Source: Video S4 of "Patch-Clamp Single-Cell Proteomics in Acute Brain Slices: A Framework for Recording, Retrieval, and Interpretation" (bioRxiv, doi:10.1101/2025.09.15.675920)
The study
The authors use glass patch-clamp micropipettes to record from single layer 2/3 pyramidal neurons in acute 300 µm coronal slices of Wistar rat medial prefrontal cortex, then try to pull each cell body (soma) out of the slice for single-cell mass spectrometry. They ask how the way a soma is retrieved affects the proteins measured.

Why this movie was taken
It documents the collection attempt on neuron #1, from the group in which no gigaseal (high-resistance pipette-membrane seal) formed, so there are no electrical recordings. Every attempt was sent for proteomics. Live differential interference contrast (DIC) microscopy; no fluorescent marker, so grey levels are optical contrast only. Single microscope view inside a camera preview window; desktop visible at the edges is not data. In the methods, light suction is applied through the pipette during withdrawal. Playback is about 7× real time; no clock or scale bar, and many frames are repeats.

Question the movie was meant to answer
What happens to the targeted soma, the pipette and the surrounding tissue during the collection attempt, and what is at the pipette tip afterwards?

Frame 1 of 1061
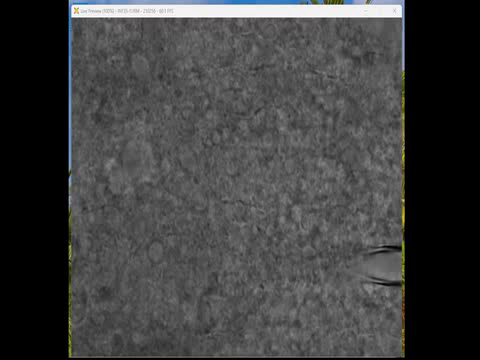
The tissue is living layer 2/3 of rat medial prefrontal cortex, where pyramidal neurons sit in neuropil, a dense felt of dendrites, axons, synapses and glial processes. Each soma holds the nucleus and much of the protein-making machinery. It stays anchored by its apical and basal dendrites, its axon and its adhesions to neighbouring cells and matrix, so pulling it out means stretching or tearing those attachments. Normally a clean membrane pressed to clean glass under slight suction forms a gigaseal, which also grips the cell mechanically. This neuron never formed one, so the attempt probes whether suction and a loose hold can free a soma, and how much of it, or of its neighbours, comes along.

At this point the tissue appears undisturbed. The neuropil is continuous and finely granular, with no cavity or drag lines, and a few smooth, pale, rounded profiles within it are probably somata or nuclei, seen only by refractive-index contrast. The pipette has entered from one side, its walls sharp but its tapering tip fading into the neuropil, probably because it lies at another depth. No soma can be seen attached to it, and I cannot yet say which profile is the target.

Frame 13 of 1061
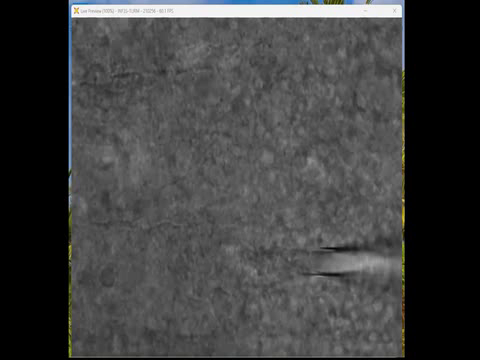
The neurons and neuropil show no response yet. What changes is mainly the depth being viewed, as the operator probably focuses along the obliquely inserted pipette, perhaps while also advancing it. The large pale profile, probably a soma, fades into blur, and different rounded bodies and segments of thin processes come into view together across the whole field. Local pulling by the glass would not change distant cells this way. The processes, which are probably dendrites or axons, sharpen piece by piece, as expected if they run obliquely through the slice.

The sharp part of the pipette now lies further into the field, and its walls are closer together, so this is a narrower stretch nearer the tip. What I called a tip in the first note was therefore probably just where the shank left the focal plane. The neuropil beside the glass stays continuous, with no clear dimple, tear or attached soma, so I see no sign that retrieval has begun.

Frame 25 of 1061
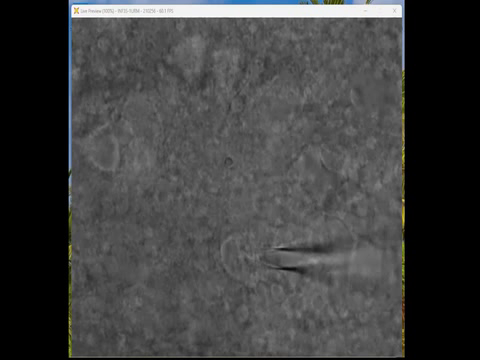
Several neuronal cell bodies now come into view together as the focus continues along the pipette, and one of them, probably the target, lies just ahead of the glass. Its far side shows as a smooth, curved rim facing away from the pipette, with granular material between rim and glass. A blurred, granular patch already sat at this spot and sharpened in place, so the cell is coming into focus rather than being pushed there. The outline fits a soma, although I cannot exclude tissue bulged by outflow from the pipette, since positive pressure is commonly used on approach.

Other large, smooth-edged profiles, probably somata, sharpen far from the glass while the long thin process fades, supporting a change of depth. The pipette walls now converge near the rounded profile, but the opening is unresolved and contact uncertain. The profile shows no neck drawn into the glass, and the neighbours stay in place, so I see no evidence of capture or extraction yet.

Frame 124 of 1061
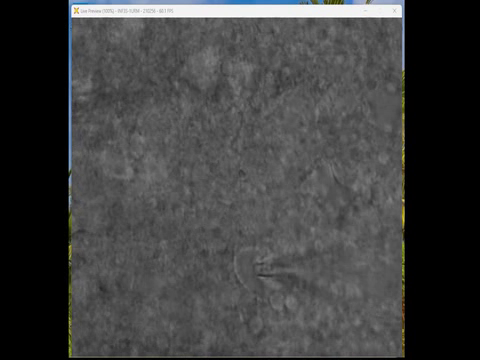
The target soma now lies directly against the pipette end, but it shows no sign of yielding to it. Its far membrane forms a firm, smooth arc bowed away from the glass, and the two pipette walls end at its near side, so the opening is finally resolved. Rim and tip sharpen at similar depths and both vanish when the focus goes past the tip into deeper tissue, where paired large somata and thin processes come into view. The cell and glass are therefore probably in contact or nearly so, although one may still overlap the other.

The target has shifted sideways together with distant somata and the small ring-like profile, which points to movement of the view or whole slice rather than pulling by the pipette. I see no neck drawn into the opening, no shrinkage and no cavity. The bowed rim could reflect gentle pushing or outflow. At least one of the small round bodies beside the cell was present earlier, so they need not be injury blebs.

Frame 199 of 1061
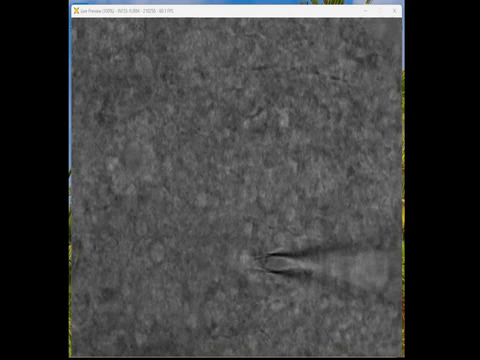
The pipette is now being raised with its mouth still against the target soma, and the soma deforms around the glass without coming free. At first the tip and the smooth far membrane are sharp together. The glass then fades from that depth while the far rim and the small round neighbours stay, so the pipette itself has moved up. What remains there is a full, smooth soma with a concave notch on its pipette-facing side and a dark recess where the tip had pressed. The far membrane keeps its bow, so I see no sign of collapse or leakage.

As the focus climbs, the notched body narrows into a small, pale granular cap that clasps the sides of the tip, now sharp beside a thin process that lies above the earlier contact. The cap is therefore probably the top of the soma, held against the glass by adhesion and perhaps suction. A curved line crossing the lumen could bound a little membrane or cytoplasm drawn inside, or be refraction.

The surrounding neuropil shows no clear cavity or stretched strands, so the dendrites and axon probably still anchor the cell.

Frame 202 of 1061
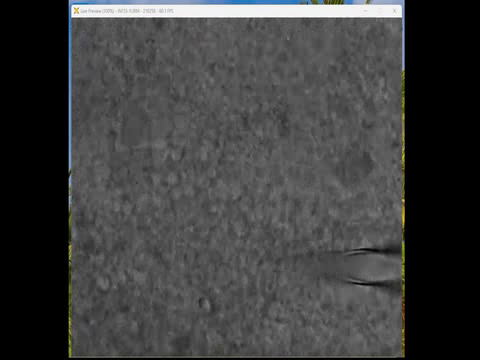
The target soma is not in view in this interval, so its fate cannot be read; the imaged plane has jumped, most likely to a shallower tissue level. Cells and neuropil across the whole field are replaced at once, including those far from the glass. The thin process and the oval profiles seen before are gone, while broad, smooth, low-contrast patches, perhaps blurred somata or nuclei, appear elsewhere. Pulling on one neuron could not rearrange distant tissue like this.

The sharp part of the pipette is now a wider, higher stretch of shank. Its narrowing outline continues faintly almost to where the tip lay, so the glass has probably not been withdrawn far, and the granular patch at the opening has simply left focus. The neuropil beside the shank shows no tear, trailing strand or cavity. The jump is too sudden to time any cell response, and may include a gap in the recording.

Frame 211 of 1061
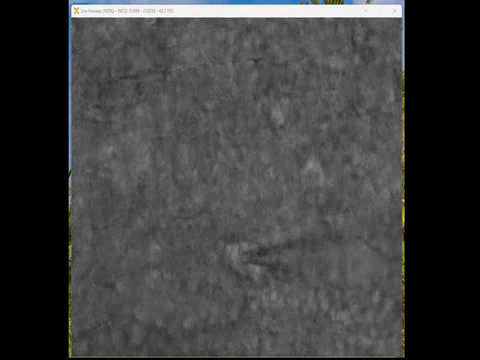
The targeted soma has still not been visibly freed, and the pipette tip remains buried in the neuropil with material at its mouth. The focus first rises to a finely granular layer, probably near the cut slice surface, then comes back through the same small oval body and pale patches before descending along the narrowing glass. That return supports the earlier reading of a depth change and shows that the neuropil beside the shank kept its arrangement.

At tip depth, the converging walls end in the same bright, irregular granular cap that wrapped around the opening before the excursion, against the same neighbours. Glass and cap have therefore kept their arrangement, so the cap is a lasting structure. Because it merged earlier into the smooth, notched soma below it, it is probably the upper part of the target pressed around the tip, although neighbouring neuropil could contribute. I see no cavity or stretched processes, so dendritic and axonal anchors may still hold the cell.

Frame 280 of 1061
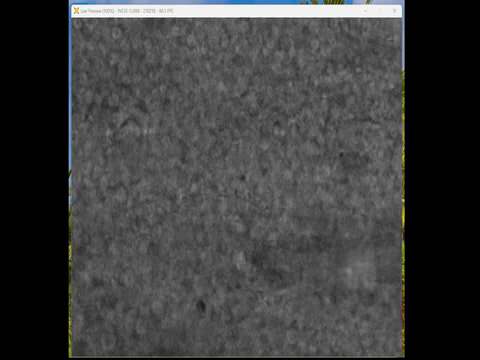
The target soma is probably beginning to follow the rising pipette through the neuropil. At first, focusing down from the cap shows the notched soma almost unchanged. Deeper, it narrows to a ragged spindle, probably the tapered base where anchoring processes leave the cell.

When the focus comes back through the same distant landmarks, the cell no longer fills the same depths. The level that had shown the pale, notched mid-body now cuts a darker, tapered section. The level where the cap had clasped the tip now holds a full, smooth oval with a bright edge toward the glass, and no tip. Neighbouring profiles return in register, so the soma and the glass have both moved up relative to the tissue, on top of the changes due to focus.

The tapered ends fit dendrites or an axon that still anchor it. The nearly featureless interior could also be a fluid-filled pocket, but a pocket would not readily rise behind the tip. By the end, a shallower granular layer with blurred shank is in view, and the tip's contents cannot be judged.

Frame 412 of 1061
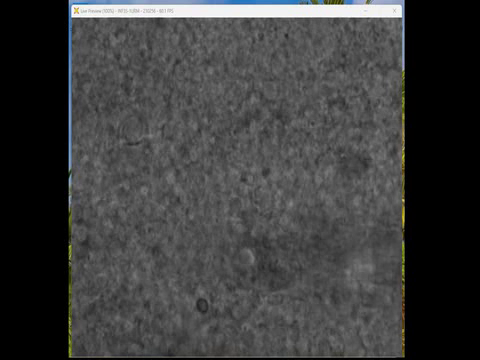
The target soma keeps rising behind the pipette, so it is probably being lifted whole through the slice. Near the cut surface, where part of the field is smooth and probably bath, the tip comes into focus beside a small dark-rimmed body, well above the level of its earlier contact, with only a small bright cap at its mouth. As the focus descends, the glass fades and the smooth, crescent-edged oval appears below it.

The oval widens as the focus goes deeper and shrinks again on the way up, but depth is only part of this. At the same landmarks, levels that had shown just a bright fleck beneath the tip later contain the oval's full outline. By the end the oval lies nearly where the glass had been, so cell and tip have probably moved up together, in small steps, while distant neighbours stay put.

Adhesion and light suction may be enough for this slow lift without a gigaseal. A fluid-filled pocket is now less likely, since it would have to travel with the glass. I see no trailing process or stretched strand, and the contact between soma and mouth is not resolved.

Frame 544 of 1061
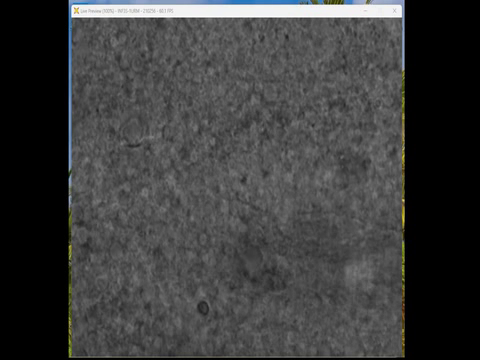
The pipette has been raised another step, and the oval target has come up beneath it, which strengthens the case that the soma is travelling with the glass. Where the slice surface partly gives way to bath, the glass narrows to a sharp tip at a level that had cut a wider piece of shank. It carries a small bright point, far smaller than the oval. This could be the top of the soma or a scrap of membrane caught at the mouth, or refraction at the opening.

Deeper, the crescent-edged oval returns almost directly below the tip, at a level where the sharp tip itself stood before. It has therefore risen through the neuropil, while distant landmarks match. A thin process, probably a dendrite or axon of a neighbour, sharpens nearby and looks continuous, with no visible stretching toward the glass.

Holding focus there, the oval turns from bright-edged to evenly grey as the plane drifts slightly, with no clear collapse or refilling. A fluid-filled pocket is not excluded, but it fits this joint upward movement poorly.

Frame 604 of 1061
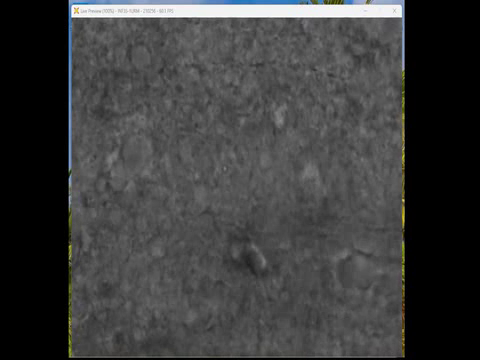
The target soma is probably leaving this level of the slice as it is drawn further up. While the neighbouring small ring, dark rounded body and thin process stay in nearly the same focus, the oval shrinks from a broad, dark-rimmed profile to a narrow, dark slit beside a brighter patch. Most of the narrowing comes early, and the slit then persists. This level held the pipette tip, then the oval, and now neither, so its emptying fits the next step of the same upward movement.

The elastic neuropil is probably closing behind the cell, since no open cavity appears. Loss of volume from a damaged soma would also shrink it, and a small focal drift could contribute.

The focus then jumps to a deeper plane with large pale neighbouring somata. Here too a full oval has been replaced by a compact, crescent-edged remnant, perhaps the tapered base of the cell or its half-closed track. The neighbours look intact, with no strands leading away. No pipette tip is in focus, so what it holds remains unknown.

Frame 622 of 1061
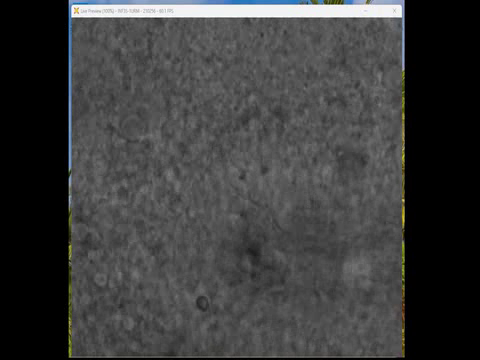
The target soma is no longer at the depths where it had been seen, and only a small remnant marks its track. As the focus rises from the large neighbouring somata, the crescent-edged remnant narrows to a small bright fleck beside a dark spot, then to a diffuse dark smudge. At each matching level the full oval had been present before, so this is more than a focus effect: the cell has left, probably upward, and the neuropil has closed in behind it.

A small dark-rimmed body beside the target, seen earlier near the pipette's raised position, comes into view at the end and confirms that the focus is moving toward the slice surface.

The neighbouring somata kept smooth outlines while in focus, and nearby processes show no bending toward the site, so any damage at these depths probably stays local. The remnant could be stretched or torn processes from the cell's base, or compressed neuropil along the track. The final smudge could also be the blurred shadow of something just above. Neither the soma nor the tip is in focus here.

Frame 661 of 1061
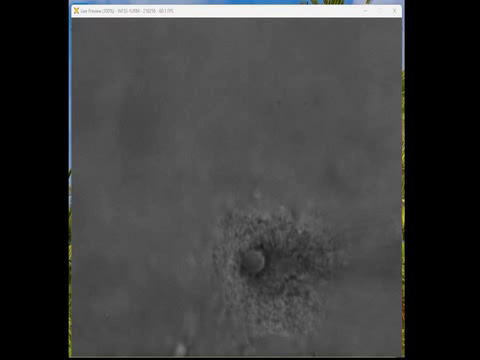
The target soma has probably been raised to the slice surface, and the neuropil around it is coming up too. A smooth, dark-rimmed round body sharpens at a level where only the pipette tip stood before, almost directly above the deeper remnant. Since the oval had been climbing beneath the tip, this is most likely the same soma, now rounded, although a freed nucleus or large bleb is possible.

As the focus rises further, the granular tissue elsewhere gives way to smooth bath, yet an island stays sharp around the pipette track. At the same landmarks the surface here had earlier shown no such island, so the tissue now stands up as a mound. Retained dendrites, axons and matrix adhesions would transmit an upward pull to neighbouring tissue in this way, although outflow from the pipette could also swell the surface.

The body sits in the mound at the head of a trough leading toward the blurred shank. It changes from dark-rimmed to shaded with focus, then holds its place along with the mound, so it is not visibly breaking free. The tip opening is unresolved.

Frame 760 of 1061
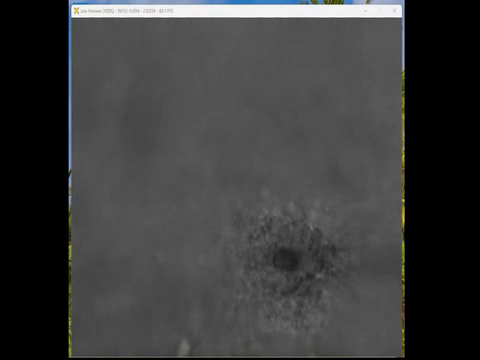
The rounded body is now being dragged along the trough toward the pipette shank, probably because the glass is pulling back with the soma attached. At first it stays put at the head of the trough. A brief look higher, in smooth bath, finds the converging pipette walls over the mound, with a pale, blurred patch at the mouth directly above the body. This fits a cell hanging just beneath the opening, although the contact itself is not resolved. The body then slides by about its own diameter, slowly at first and faster toward the end. The mound's granules move about half as far and distant landmarks barely move, so this is not stage drift, and the neuropil is stretching or slipping past the cell.

The body keeps its size but turns from bright-edged to dark and then blurred while the neuropil stays fairly sharp, so it is probably also rising. Suction, adhesion or a membrane tether could transmit the pull. A soma is most likely, though a freed nucleus or large bleb is not excluded. No snapped process is visible, and complete detachment remains unproven.

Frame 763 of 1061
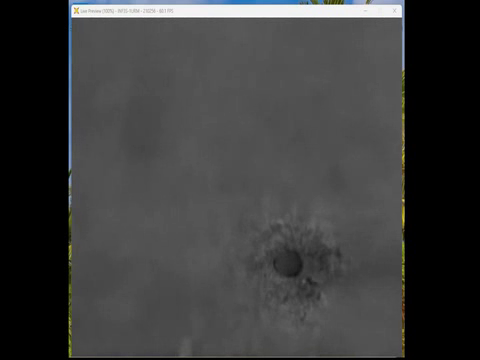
The rounded body now appears to ride at or above the top of the lifted neuropil, which supports the view that it is being raised and not just dragged sideways. As the focus climbs, the granular mound shrinks to a small, blurring island while the body sharpens into a nearly perfect circle with a crisp, dark rim, so it lies higher than most of the tissue around it. It moves only slightly, so the fast slide seen just before has largely paused.

The smooth rim suggests a closed membrane still bounds the contents, as in a rounded-up soma, freed nucleus or large bleb. Its featureless interior shows no nucleolus or granules to separate these, and the slight apparent enlargement is probably focus. The mound clings around its sides with faint radial streaks, perhaps neuropil strands under tension, but blur could mimic them. The pipette mouth is not in focus, so capture remains unproven.

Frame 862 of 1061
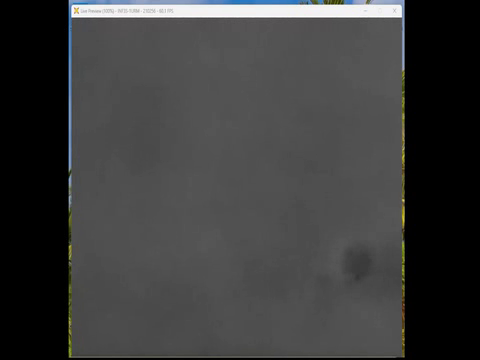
The rounded body has probably come clear of the neuropil and is now carried by the pipette through the bath, the best evidence so far that a soma-sized object has been retrieved. As the focus climbs, the granular collar thins and vanishes while the body stays defined, until it sits in smooth bath directly under the converging glass. Slightly higher, the tip sharpens with a small, bright, structured plug at its mouth, narrower than the body. Then the body reappears lower, bulging to one side of the tip.

This arrangement suggests a body too wide to enter the opening, held beneath it by suction on a small portion of membrane or cytoplasm, although refraction could mimic the plug. At the end it shifts quickly toward the shank by more than its own diameter and blurs, as expected if glass and cargo withdraw together. My doubt about detachment therefore weakens, but trailing strands could hang out of focus, and soma, nucleus and bleb remain indistinguishable.

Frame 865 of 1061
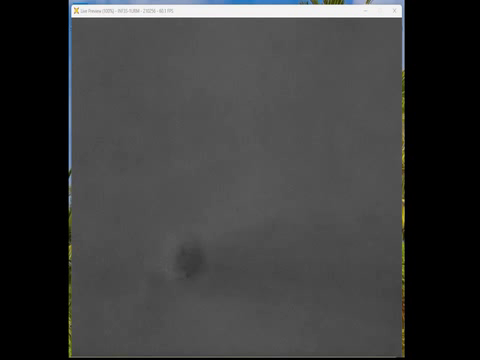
The rounded body stays with the pipette while both shift back across the field, so nothing here suggests the cargo has been lost. Its blurred, dark profile keeps nearly the same size and leads the faint wedge of the out-of-focus shank, and a small dark point stays at its edge. Most of the shift comes in one jump, after which it barely moves.

The diffuse patches behind, probably slice far below focus, at first shift the same way, though by somewhat less. The operator is therefore probably moving the view to follow the pipette, perhaps while also moving the glass. That makes this a weak test of how firmly the body is held. The earlier fast shift toward the shank was different, because the background then stayed almost still while the body moved.

I see no trailing strand, but blur would hide a thin dendrite or membrane tether. The dark profile could also include the blurred tip itself, so whether it is soma, nucleus or bleb stays open.

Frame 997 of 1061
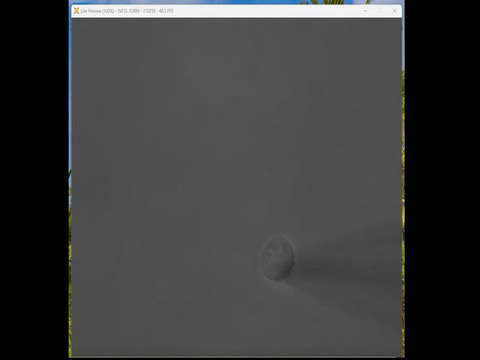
The pipette is now carrying a rounded, membrane-bound body through the bath, probably the target soma or a large part of it. The body stays at the mouth as the glass changes position. When the focus drops to the blurred slice and returns, it is still there with nearly the same size and smooth outline.

At tip level, the opening is much narrower than the body and a curved boundary lies inside the lumen. This fits a small cap of membrane or cytoplasm held by suction while the rest bulges outside, although refraction at the glass could mimic it. A grip like this may hold without a gigaseal.

I earlier called the interior featureless, but small granules and fine relief now show, which makes an empty bleb less likely. Soma and freed nucleus remain hard to separate. No dendrite or strand trails from the rim, so the processes have probably been sheared off, and the smooth edge fits a resealed membrane but does not prove it is intact.

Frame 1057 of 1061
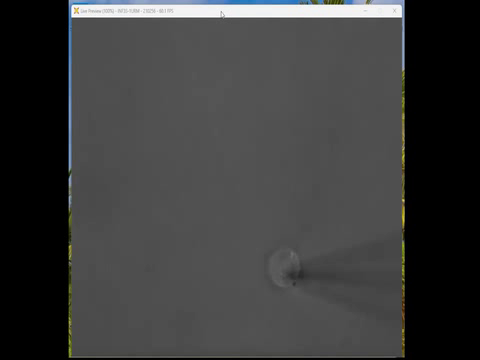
The retrieved body stays attached to the pipette in the bath, so the attempt ends with a soma-sized object at the tip, most likely the target soma. When the focus leaves and returns, the body reappears at the mouth with the same small surface spots in much the same arrangement, so it has neither dropped off nor obviously rotated. Suction on a small patch of membrane is probably enough to hold it without a gigaseal.

It then turns from dark to bright as a nearby plane sharpens, probably from focus alone, since its size and oval outline barely change and then hold steady. I see no clear shrinkage, rupture or stream of leaking cytoplasm, although DIC cannot show slow protein loss. A small dark point beside the tip, perhaps the one noted earlier, could be a process stump, a bleb or adhering neuropil.

No long dendrite trails in focus. Most of the body remains outside the glass, exposed to the bath, and neither its completeness nor its purity is established.

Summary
Layer 2/3 pyramidal somata are anchored by dendrites, an axon and adhesions, so retrieval needs enough grip to overcome those attachments. There is no clock, so times are frame numbers. Through frames 1–124 the focus followed the pipette down to a smooth, bowed soma at its mouth. By frame 199 the glass had been raised, leaving a notched soma whose top clasped the tip. From frames 212–544 pipette and soma climbed through the slice in small steps: at matched landmarks, levels that had held the tip later held the soma. By frames 604–622 those levels held only a slit or small remnant. By frame 661 a rounded body, probably the same soma, sat in a mound of lifted neuropil at the slice surface. It was dragged along the pipette axis by frame 760, was in the bath by frame 862, and remained on the tip through frame 1057. Much of the other apparent change was refocusing.

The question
The movie largely answers it. A soma-sized, rounded body is at the tip at the end, mostly outside the glass (862, 997, 1057). Repeated passes at matched depths link it to the contacted soma of frame 124, although it was not followed without breaks, so a freed nucleus or large bleb is not fully excluded. The authors' companion recording of neuron #4, held in whole-cell mode, shows a similar oval beneath a raised tip and a similar mound. Neighbouring tissue was lifted locally (661–763), while distant tissue barely moved and the deeper track closed without an open cavity. The moment of detachment and any breaking processes were not resolved. The authors describe this soma as visibly intact, but DIC cannot show membrane integrity, protein loss or thin adhering neuropil.

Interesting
First, the soma rose with the glass without a gigaseal. Its top clasping the tip (199–211) suggests that adhesion plus light suction gripped it. The joint rise is well supported, the grip mechanism is a guess. Recorded pipette pressure and resistance during fast z-stacks would test it.

Second, neuropil rose into a mound with faint radial streaks (661–763), and a small dark point stayed on the body. Retained processes or matrix may have transmitted the pull, so neighbouring material could join the sample. In Patch-seq, microglial transcripts are common in samples from single neurons (PMC10374462). The mound is fairly certain, its cause less so. Sparse labelling of dendrites and glia would test this.

Third, the body kept a smooth, rounded outline without a visible long dendrite (997–1057). Processes may have sheared and the membrane resealed. In nucleus extraction, the membrane stretches around the nucleus and seals behind it, leaving the soma in place (PMC8428855). Here no full soma profile remained at its former depths, which favours soma retrieval. The resealing is speculative. A cytosolic dye, a membrane-impermeant dye and a nuclear stain would separate these and report leakage.

